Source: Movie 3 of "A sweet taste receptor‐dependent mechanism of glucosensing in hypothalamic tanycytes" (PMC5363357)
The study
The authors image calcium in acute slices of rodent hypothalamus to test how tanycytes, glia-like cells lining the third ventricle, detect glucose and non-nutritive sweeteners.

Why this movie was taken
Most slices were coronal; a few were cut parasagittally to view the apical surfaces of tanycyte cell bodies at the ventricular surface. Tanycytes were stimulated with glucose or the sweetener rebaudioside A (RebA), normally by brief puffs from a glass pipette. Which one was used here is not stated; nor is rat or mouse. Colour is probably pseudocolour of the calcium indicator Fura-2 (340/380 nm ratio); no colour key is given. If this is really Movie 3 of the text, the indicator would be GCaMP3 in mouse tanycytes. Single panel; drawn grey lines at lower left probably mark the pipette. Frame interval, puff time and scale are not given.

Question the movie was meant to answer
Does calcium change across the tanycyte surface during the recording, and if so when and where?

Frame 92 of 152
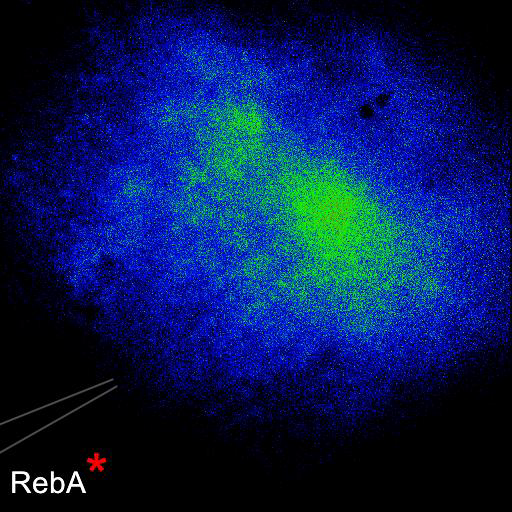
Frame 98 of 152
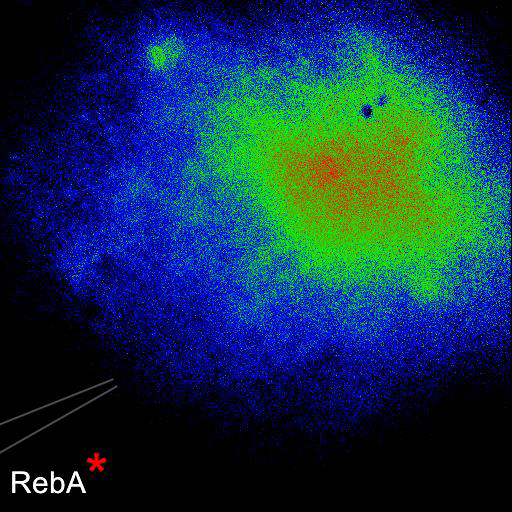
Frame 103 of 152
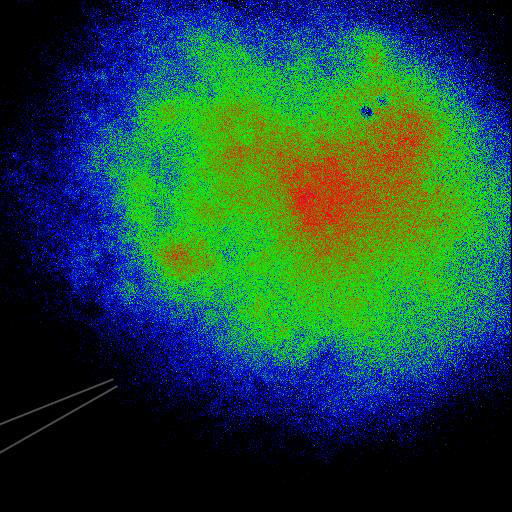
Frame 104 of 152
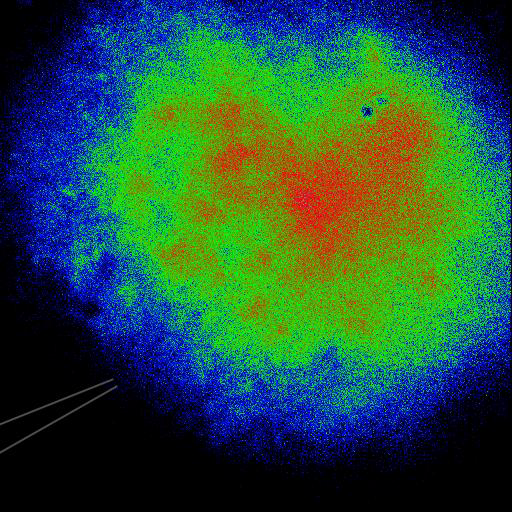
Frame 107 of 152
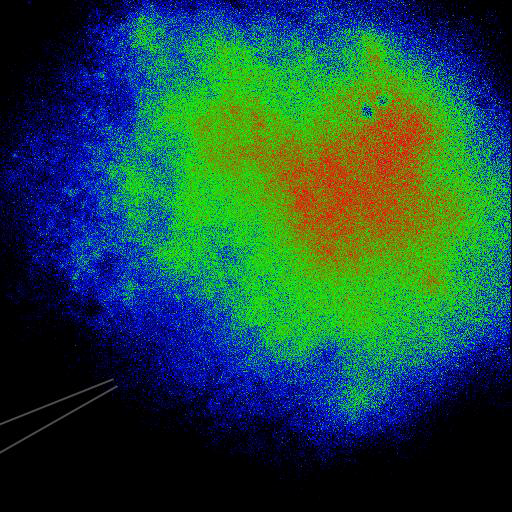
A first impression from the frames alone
The wave advances in jumps: slow creep, stall and slight retreat, then a leap of about six cell widths. The border moves about one cell width per frame at 99-100, slows at 101, slips back at 102 and leaps at 103. A cluster deep in the pipette-facing flank fires at 102, ahead of the border. Simple diffusion should slow with distance, not stall and then accelerate. Inference: cells ahead may be brought close to threshold by ATP or by gap-junction coupling, until a secondary source tips them over together. A dropped frame or an edit between 102 and 103 could mimic a leap.

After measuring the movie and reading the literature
Calcium wave across tanycytes advances in bursts
In one slice after one sweetener application, a calcium response spread over the cells lining a brain ventricle in three bursts with little advance between them, the last adding about three to five cell widths in one frame; what caused the bursts is untested.

Two limits come first. This is one RebA response in one slice, and the pulse times and frame interval needed to find its cause are missing.

Tanycytes line the third ventricle. They answer sweet compounds with a small direct calcium rise and then a larger wave dependent on P2Y1 receptors (Fig. 8). The first reader saw the face-on wave creep, stall, slip back and leap.

That is seen in the pixels. The pipette-facing border moved +1.3, +0.5, +0.1, -0.8 and +5.1 cell widths at frames 99-103. Across directions the leap is about 3-5 cells at 103, with ventral advance spread over two frames.

The leap is the third of three bursts. By steepest rise, 285 of 289 cell-sized squares (291/293 and 289/294 on shifted grids) were recruited at 95, 98-100 or 103-104. Stricter reading blurs the pauses: by half-peak 250-253 squares fall in bursts and 33-40 in pauses, and by a fixed threshold 62-67 had already crossed at 93-94. Even so, none of 500 simulated steady fronts had so few pause squares.

The slip back at 102 is not simply fading between bursts. The outer band falls by the same fraction as later, but the core also dips, which it does not do after the last burst. I cannot explain that.

Editing was a worry, as the file has padding and a splice. Quiet tissue shows no step at 102, and tissue drift is about 3 px against a leap of about 100 px. Small foci fade smoothly across 102-103, but they may be one event and light from the leap could hide a gap. Unequal timing stays possible.

The cluster ahead at 102 is real. Nearness to it predicts a larger rise at 103 (partial r -0.60; four comparisons with other foci gave -0.28 to +0.04). Against it as sole trigger, squares 10-14 cells away rise in the same frame, and of four earlier frames with forward foci two were followed by strong recruitment and two were not.

The cause is untested. Sweetener was given in pulses about 2 s apart, and each pulse could tip a larger ring over threshold; I put this at about 40%. My search for single-pulse movement did not support it, and the largest burst follows the end of the mark. Jet release, primed saltatory spread, the cluster and frame timing remain.

The paper reports radial waves; I found no stepwise advance in the text read or Figs 2, 3, 7, 8 and 9. Movie 2, side-on, recruits without pause. Burst-like astrocyte waves are known. One brief timestamped puff, with and without MRS2500 or a gap-junction blocker, would separate these explanations.

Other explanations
1. Intrinsic saltatory propagation by primed cells, about 23%. FOR: largest burst is last, farthest out and after the mark; the later ring is raised 0.08-0.10 beforehand. AGAINST: that rise may be scattered light; Movie 2 recruits without pauses; no single-puff or blocker trial; n=1.
2. Jet release (flow holds the signal back until the puff stops), about 15%. FOR: the dip at 102 coincides with mark-off and the leap goes toward the pipette next frame; tissue drift begins with each mark. AGAINST: flow not measured; a pause also occurred with the mark on; drift continues after the mark.
3. Forward cluster as main trigger, about 12% (a local contribution is likelier). FOR: nearness to it predicts larger increment at 103 at fixed core distance (partial r -0.60, n=239; other foci -0.05, -0.28, -0.22, +0.04); 2 of 4 earlier forward-focus frames (94, 98) were followed by strong recruitment in the next frame. AGAINST: 2 of 4 (100, 101) were not; squares 10-14 cells away rise in the same frame. Points are spatially dependent and direction is confounded.
4. Unequal frame times, dropped frames or edit, about 10%. FOR: padding and a splice elsewhere; label ends at 101. AGAINST: foci fade smoothly across 102-103 (weak, possibly one event); no step in quiet tissue.

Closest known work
Nearest: PMC5363357 (source, opened): same movie; radial RebA wave, pulsed puffs, ATP/P2Y1 secondary response. Left as new: only the timing, that recruitment in this one response came in three bursts.
PMC3199278 (opened, passages): ATP puffs evoke 'burst-like' astrocyte Ca2+ signals in round or ellipsoidal waves in accumbens slices at about 10 um/s, not influenced by perfusion direction; different cells and stimulus, no stall-leap in the passages read.
PMC5681271 (opened, passages): same lab, amino acids, 16 manual 300 ms puffs about every second; tanycyte Ca2+ and ATP waves.
PMC5640625 (opened, passages): astrocyte waves fast near the source, slower farther out; no late acceleration.
PMC2928752 (opened, passages): theory of threshold-coupled astrocyte waves.
PMC6275304 (opened, passages): tanycytes coupled by Cx43; says route of their Ca2+ waves is unknown.
PMC6476911 (opened, passages): review, no stepwise wave found.
Frayling et al. 2011 was not found in the searches and not read.

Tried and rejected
Corrected on checking: I had written that foci at 94, 100 and 101 were not followed by a leap; 94 was (burst at 95), as was 98, so the tally is 2 of 4. I had called the retreat ordinary decay; the core dip speaks against that. I had written that nothing moves; there is slow drift of about 3 px. I had implied near-empty pauses; that holds only for steepest rise.
Against the burst reading: half-peak puts 33-40 of 289-294 squares in the pauses, fixed threshold puts 62-67 before the first burst.
Rejected: steady front of the simulated kind (500 runs); whole-field brightness step or movement as cause of the leap. 
Failed or inconclusive: first ROI detection (654 fragments; replaced); simple correlations of core and cluster distance (-0.42, -0.40); detecting single puffs from motion; frame interval from published traces, so no speeds in um/s.

